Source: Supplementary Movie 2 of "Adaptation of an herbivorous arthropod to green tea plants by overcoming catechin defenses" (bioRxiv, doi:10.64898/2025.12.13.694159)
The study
The authors compare a tea-adapted population of the Kanzawa spider mite (Tetranychus kanzawai, collected on a tea farm), a non-adapted population of the same species, and the two-spotted spider mite (T. urticae), to learn how mites cope with catechins, defence compounds of tea leaves.

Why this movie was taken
It is one of nine movies of a contact test (three populations; control, catechins, or the repellent fenpropathrin). Here one newly moulted adult female of the tea-adapted population walks on a 9.0 × 9.0 mm glass plate. One half (4.5 × 9.0 mm) carries a 10% catechin mixture in solvent (methanol with 0.1% brilliant blue FCF dye and 0.1% Tween 20); the other half carries solvent only. Filmed through a stereomicroscope for 10 min at 29.97 fps, played at 32×. The pink line is probably the software-tracked path, as in the paper's trajectory figure. The text does not say which side is treated, or what the green and pale blue tints and dark blue corners mean. No clock or scale bar is visible.

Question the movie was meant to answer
How does this mite divide its time and movement between the catechin-coated half and the solvent half?

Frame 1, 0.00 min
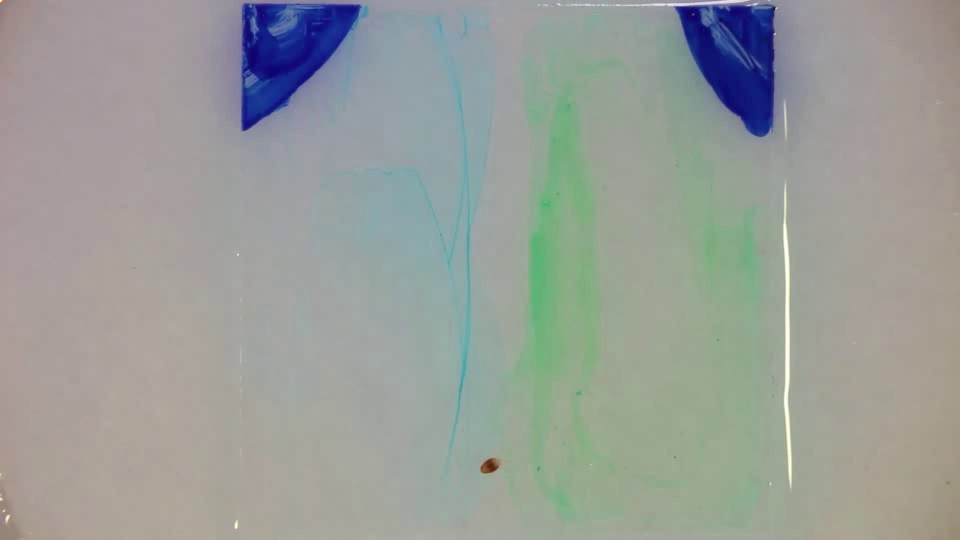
The system is a single adult female spider mite, an eight-legged arachnid under half a millimetre long that normally lives on leaves and pierces their cells with needle-like stylets to drink the contents. Spider mites have contact chemoreceptors on the pedipalps and front legs, so a walking mite can taste a surface with each step. Catechins are barely volatile, so she probably has to touch the residue to detect it. With no leaf to feed on, the test isolates this contact sense and its coupling to locomotion: she may turn back at the border, change speed, linger, or cross as if the compounds did not matter. Any of these could accompany tea adaptation, which may also involve detoxification that this assay cannot show.

She now sits close to the midline near one edge of the plate, just on the half with thin, line-like residue, a short walk from the half with broad streaks. The dried coatings are uneven, so her exposure will vary within a half. The two tints differ, probably because yellowish catechins shift the dye's hue, which would make the broadly streaked half the treated one. Two plates elsewhere in the series that look like controls have matching halves, while another carries the same shifted tint on one half only, so I think this likely, though unconfirmed. No track is visible yet, and one frame cannot show whether she is walking or which half she favours.

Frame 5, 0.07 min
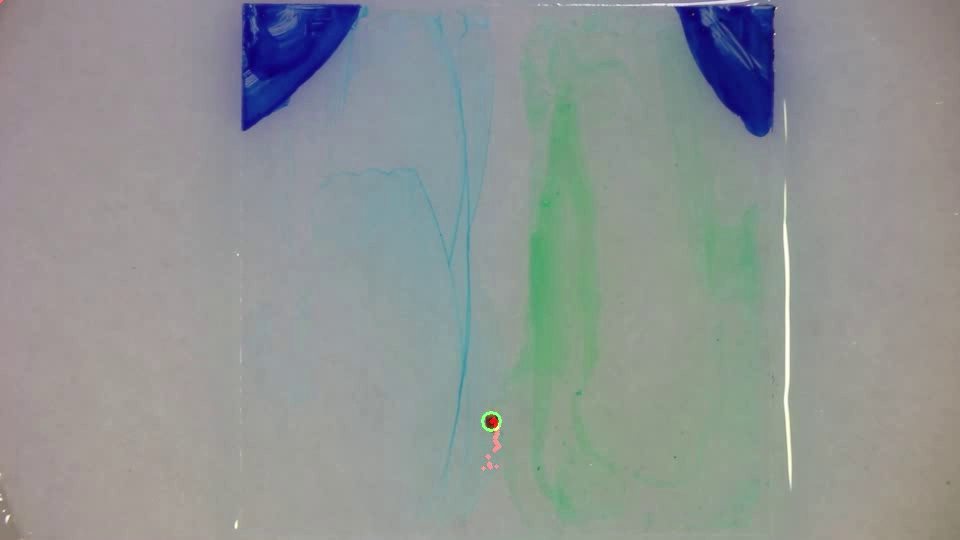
The female starts walking, and she travels along the border between the coatings rather than across it. She barely moves for the first second, then heads up the plate for about two seconds, bending slightly toward the broadly streaked half, before slowing sharply and veering a little back. Scaled to the 9 mm plate, she covers roughly three-quarters of a millimetre, about two body lengths, and stays just on the thin-line half.

Her legs and nervous system are clearly producing normal forward locomotion. The slowing could mean that her front legs or palps have met a change in surface chemistry or texture, but spider mites also walk in bouts with short pauses, so this is no evidence of repulsion or attraction. The track drawn behind her confirms the path. The scattered points at its start may be small turns on the spot or tracking jitter. She has not yet sampled the streaked half decisively.

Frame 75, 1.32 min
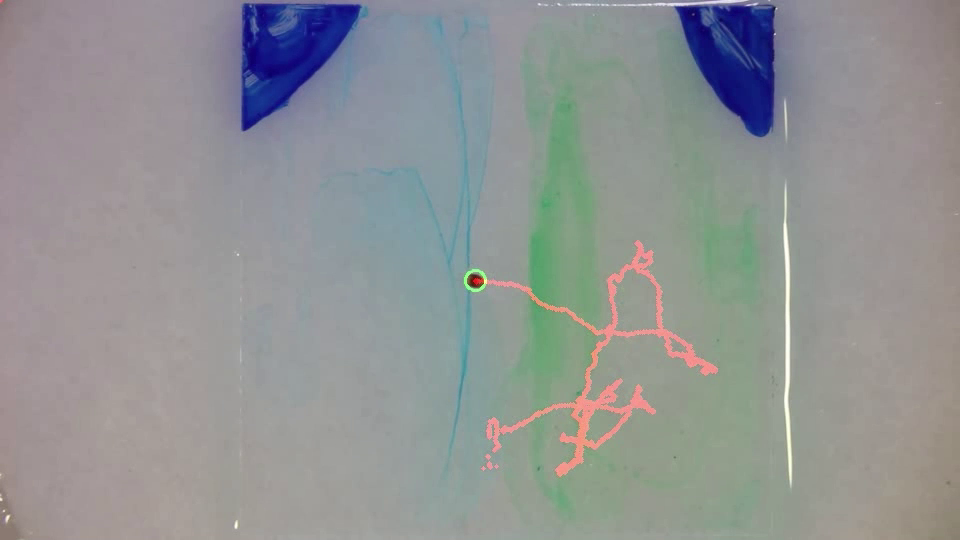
The female now explores the broadly streaked half thoroughly, then leaves it. She crosses the midline within seconds and stays there for over a minute, so contact with this coating, whichever it is, neither turns her back at the border nor visibly impairs her walking. For the first half of the interval she doubles back repeatedly within a patch under 2 mm wide, then makes longer excursions toward the plate's middle and outer side. She reverses about 1 mm short of the edge, so the edge itself probably does not force that turn.

Her pace is uneven while she turns: she averages about 0.25 mm/s but nearly stops at several reversals, as if sampling the surface. This stop-and-turn walking could be local search, a response to chemical stimulation, or ordinary exploration of bare glass. Her return is the straightest and probably fastest leg, roughly 4 mm in about 12 seconds, across the dense streak with little deflection. If this half carries catechins, she tolerates them at first contact, but her exit could be either delayed avoidance or chance.

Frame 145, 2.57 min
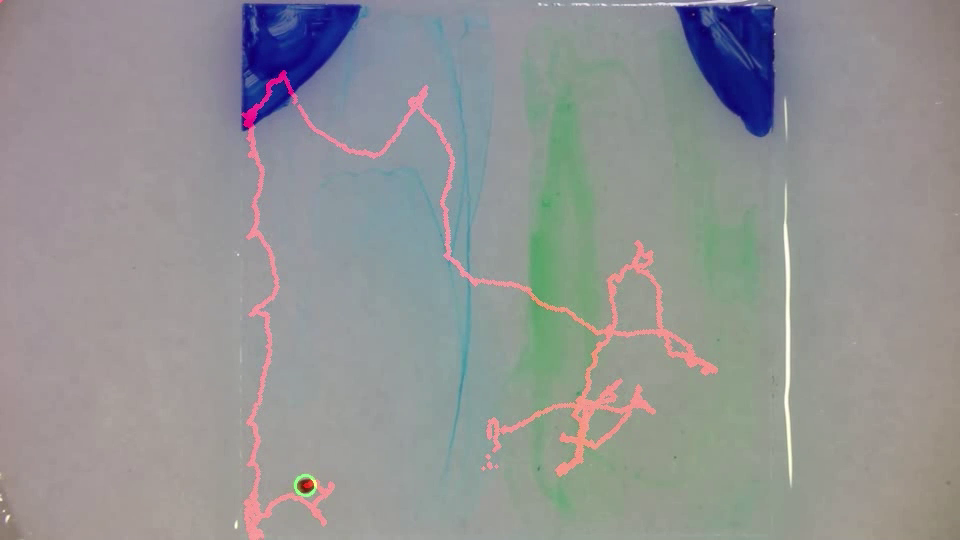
The female stays on the thin-line half for the whole interval, and her walking changes from compact searching to long-range exploration guided by the plate's edge. She first walks about 3 mm up the plate, roughly alongside the midline and about 1 mm from it, turns sharply, then slants outward. Her pace is 0.3 to 0.4 mm/s, so her exit from the streaked half, which I called probably her fastest leg, now looks fairly ordinary. She crosses part of the dark corner patch, which is no barrier to her, and reaches the outer edge.

She then follows that edge for about 7 mm, curving inward and touching back several times. This scalloped path suggests that her front legs repeatedly lose and regain the rim, a touch response that could serve a mite at a leaf margin. Near the next corner she slows below 0.1 mm/s and turns on the spot for almost 20 seconds, then makes a short foray inward.

Her time is now split almost evenly. Straighter travel here could reflect a different coating, but edge guidance explains much of it.

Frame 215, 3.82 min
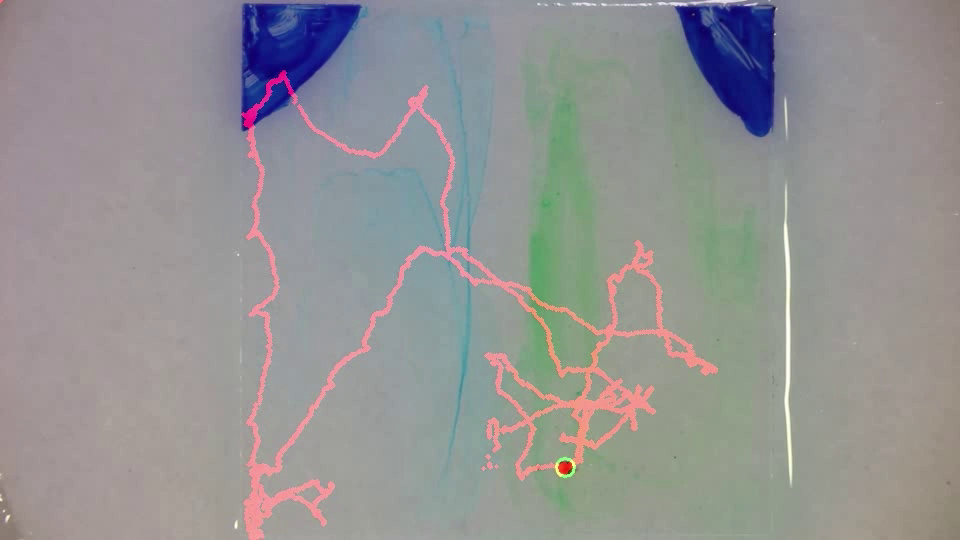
The female leaves the rim and returns to the streaked half, so her earlier exit did not produce lasting avoidance. After turning back to the edge and lingering there, she cuts across the open thin-line half, about 4 mm in 13 seconds. This weakens my suggestion that edge guidance explains most of her straight travel there.

She then crosses the midline and the dense streak at a similar 0.3 to 0.35 mm/s, with no obvious halt. Her path runs beside her earlier outward track before separating. Spider mites spin silk as they walk, so she may be touching her own thread, but none is visible and the overlap could be chance.

Back in her earlier patch, she again makes short, repeated reversals. She steps just past the midline, then turns back in. Repeated turning there fits stimulation by the coating, but also silk or local texture. Her time remains fairly evenly split, so if this half carries catechins, she is tolerating renewed contact.

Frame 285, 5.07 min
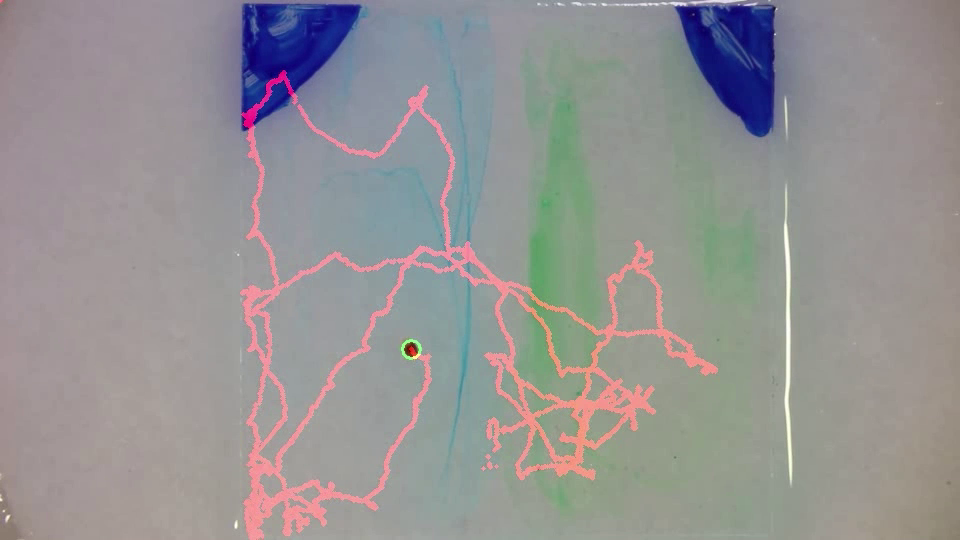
The female ends her second visit to the streaked half, again by walking rather than any visible escape response. She reverses briefly in her old patch, then within about 10 seconds heads up and out across the midline. She probably speeds up slightly, from about 0.3 to 0.4 mm/s, but this could be normal variation.

Her route merges with her two earlier tracks just past the border, and she then follows the rim back to the same corner. This repeated use modestly strengthens the idea of silk following, though no thread is visible and the rim alone could lead her there. Near that corner she again turns compactly, which weakens my link between repeated reversals and the streaked coating. She then walks inward and turns aside about 1.5 mm short of the midline, where contact sensing cannot yet detect the other coating.

My "fairly even" split no longer holds: she has now spent roughly 3 of 5 minutes on the thin-line half. With so few visits, this could be mild avoidance or attraction to the rim.

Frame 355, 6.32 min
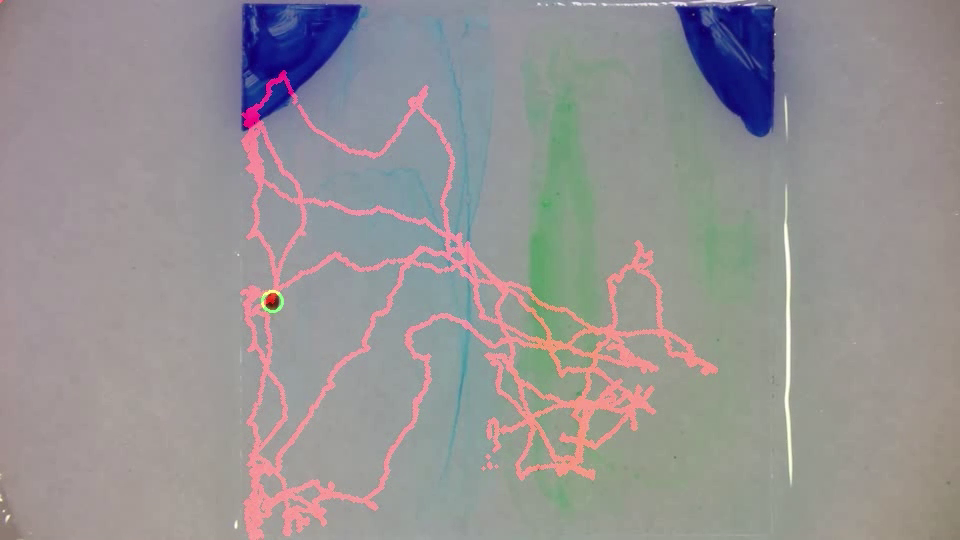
The female makes a third, much shorter visit to the streaked half, then returns to the rim. Her turn short of the midline was therefore no lasting refusal, because she loops round and crosses within seconds. She walks across the dense streak at nearly 0.4 mm/s, then slows to little over 0.1 mm/s and turns within less than a millimetre for about 12 seconds, before retreating at about 0.35 mm/s. The visit lasts about 25 seconds, against more than a minute for the first.

If this half carries catechins, a shorter stay could reflect growing aversion, but a few visits cannot separate that from chance or familiarity with the patch. Her quick recovery of walking speed after the slow turning argues against rapid impairment.

Her exit again converges on her earlier crossings at the border, which fits silk following. Her new entry point and her fresh route across the thin-line half show that she does not need an old trail. She lingers beside the corner patch, then cuts inward and down at nearly 0.4 mm/s toward an old junction of her tracks. She has now spent roughly 65% of her time on the thin-line half.

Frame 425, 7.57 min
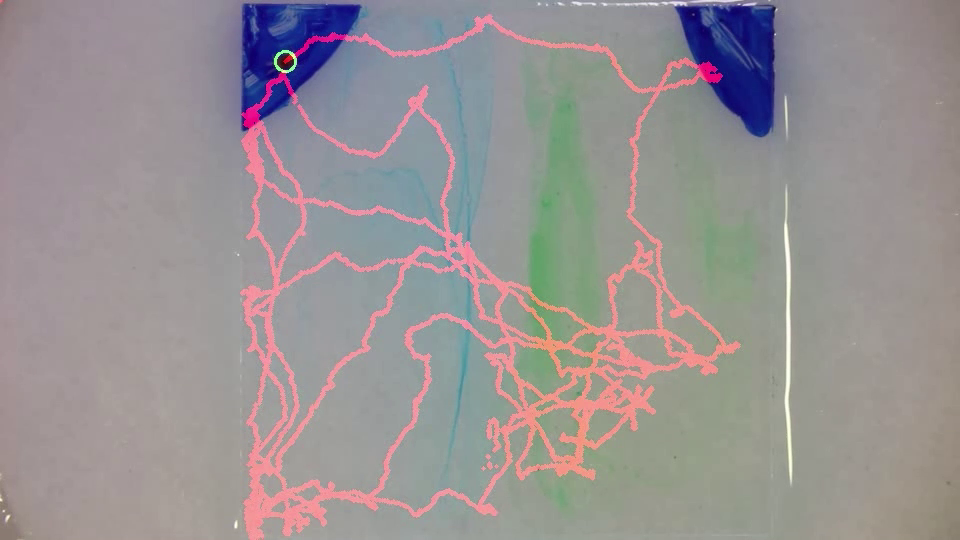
The female now ranges right across the plate and walks faster on both halves, and her fourth visit to the streaked half is a traverse rather than a compact search. Her path averages 0.35 to 0.4 mm/s, against under 0.3 mm/s in each earlier interval, so this looks like general arousal or sustained searching rather than a response to one coating. She follows the rim and then the base of the thin-line half, crosses near her starting point, and comes within about 0.7 mm of the far edge. She then turns back and heads up through untracked glass at up to 0.5 mm/s, no faster than she had just walked beside the opposite rim. Her walking still looks unimpaired.

This visit lasts almost 40 seconds, which weakens my idea of growing aversion. She turns tightly at that half's dark corner patch, as she did beside the other one, so local texture may drive turning on either coating. Her exit near the top edge ignores her older border crossings, so she needs neither silk nor a familiar route.

She now walks over the opposite corner patch, meeting her old track. A little over 60% of her time has gone to the thin-line half, a modest bias compatible with tolerance.

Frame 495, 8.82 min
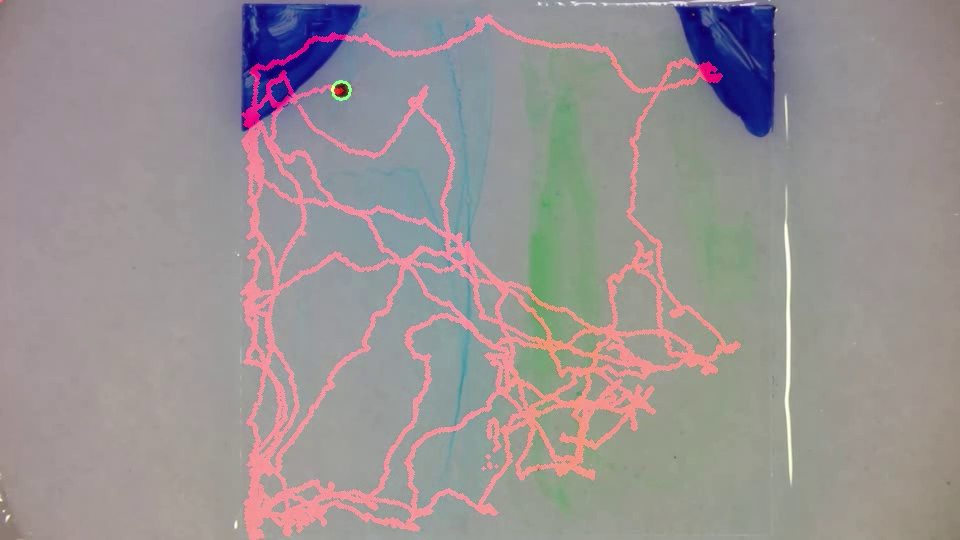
The female spends nearly this whole interval on the thin-line half, and for the first time she approaches the streaked half and turns back at the border. From the corner patch she follows the rim about 7 mm to the opposite corner, turns briefly there, then moves along the base and up to the midline. She reaches or barely grazes it among her older tracks, then heads away diagonally across the thin-line half.

Unlike her earlier turn 1.5 mm short, this one happens where front legs and palps could taste the other coating. She approaches at about 0.3 mm/s, almost stops for a second or so at the midline, then leaves at nearly 0.5 mm/s for about 4 mm. This slow-turn-accelerate sequence is what contact avoidance would look like, and it is the clearest candidate so far. It is still one event, though, and she has reached similar speeds away from the border, so old silk or chance could also redirect her.

After a small loop at the corner patch she heads inward again. Her share of time on the thin-line half rises to about two-thirds, partly because the rim repeatedly holds her there. Her walking remains unimpaired.

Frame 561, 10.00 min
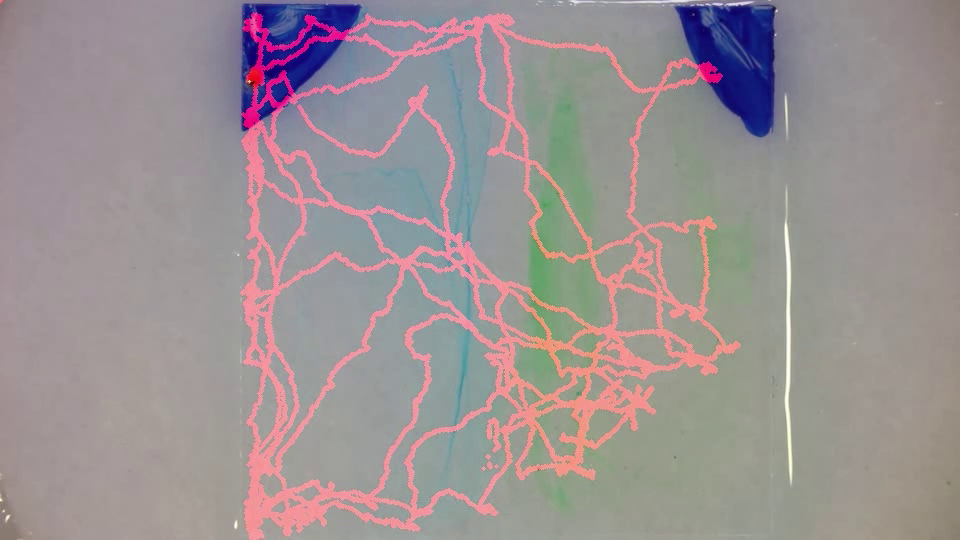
The female makes a fifth visit to the streaked half, so her turn-back at the border was not lasting avoidance. She heads to the top edge at her earlier crossing point, then walks down near the midline and onto the dense streak. She covers nearly 6 mm in about 13 seconds, nearly 0.5 mm/s, turns near the outer side about 1 mm short of the edge, slows to about 0.25 mm/s, then leaves at about 0.45 mm/s. At the midline she steps just out, back and out again before rejoining the top edge.

Fast walking is not specific to this half, because she also reached about 0.5 mm/s on the thin-line half around 6.3 min. In the open glass she has simply become faster on both coatings with time. The 30-second stay leaves her walking unimpaired. She finally slows at the opposite corner patch.

Over ten minutes she spends about two-thirds of her time on the thin-line half, more than half of that along the rim. Away from the rims she has given the two halves similar time. If the streaked half carries catechins, this looks like tolerance with at most mild avoidance; confirming it needs the coating's identity, the control and more mites.

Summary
A newly moulted female spider mite tastes surfaces with her pedipalps and front legs as she walks, so each step can feed contact chemistry into turning, speed and stopping. She starts beside the midline, crosses onto the broadly streaked half within seconds and searches there for over a minute, with repeated reversals, before leaving at about 1.3 min. By 2.57 min she is following the rim of the thin-line half. By 3.82 min she is back on the streaked half, and she leaves again before 5.07 min. Shorter visits follow: about 25 seconds before 6.32 min, almost 40 seconds before 7.57 min and about 30 seconds after 8.82 min. Just once, before 8.82 min, she turns back at the border itself, almost stopping and then leaving faster, but she later crosses again. In open glass she usually walks at 0.3 to 0.4 mm/s, reaching 0.5 mm/s on legs over both halves, and she is faster after about 6.3 min than before. She shows no visible impairment, and ends at the corner of the thin-line half.

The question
The movie answers this largely. The female makes five visits to the streaked half, totalling about a third of the ten minutes, and spends about two-thirds on the thin-line half. The 1.32 min frame shows early, dense searching on the streaked half; 5.07 and 7.57 min show return visits and growing rim use; 10.00 min shows tracks across both halves. She neither refuses nor flees the streaked coating. That half is probably the treated one: its tint shift is absent from two plates of the series that look like controls and present on one half of another plate, where the mite stayed off the tinted half as far as she could be tracked. On that reading, this female tolerates catechins with at most mild avoidance. One mite per condition cannot show that the difference is due to tea adaptation.

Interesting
First, her side bias is a rim bias. More than half of her time on the thin-line half is within 0.6 mm of an edge, but she never comes that close to an edge of the streaked half. In open glass she spends slightly more time on the streaked half, about 200 seconds against 170. Mites on the two control-like plates followed the rims of both halves about equally, so missing one rim is unusual. She may cut her treated-side walks short before reaching it, or avoid settling along it. I am confident of the pattern, not its cause; swapping sides across many mites would test it.

Second, her border crossings converge near the plate's middle and at the top edge. Two-spotted spider mites lay silk as they walk and can follow trails of it [PMC3077419], so she may be following her own. My confidence is low, since other crossings ignore old tracks and no silk is visible. Staining silk, or changing the plate midway, would test this.

Third, she reverses sharply about three times as often per millimetre in the open part of the streaked half as in the open thin-line half, where most of her reversals come at the rim and corners. Catechin contact may trigger turning without driving her off, but the coating's texture differs too and the counts are small, about a dozen against three or four. My confidence is moderate; turning rates on texture-matched coatings would separate texture from taste.

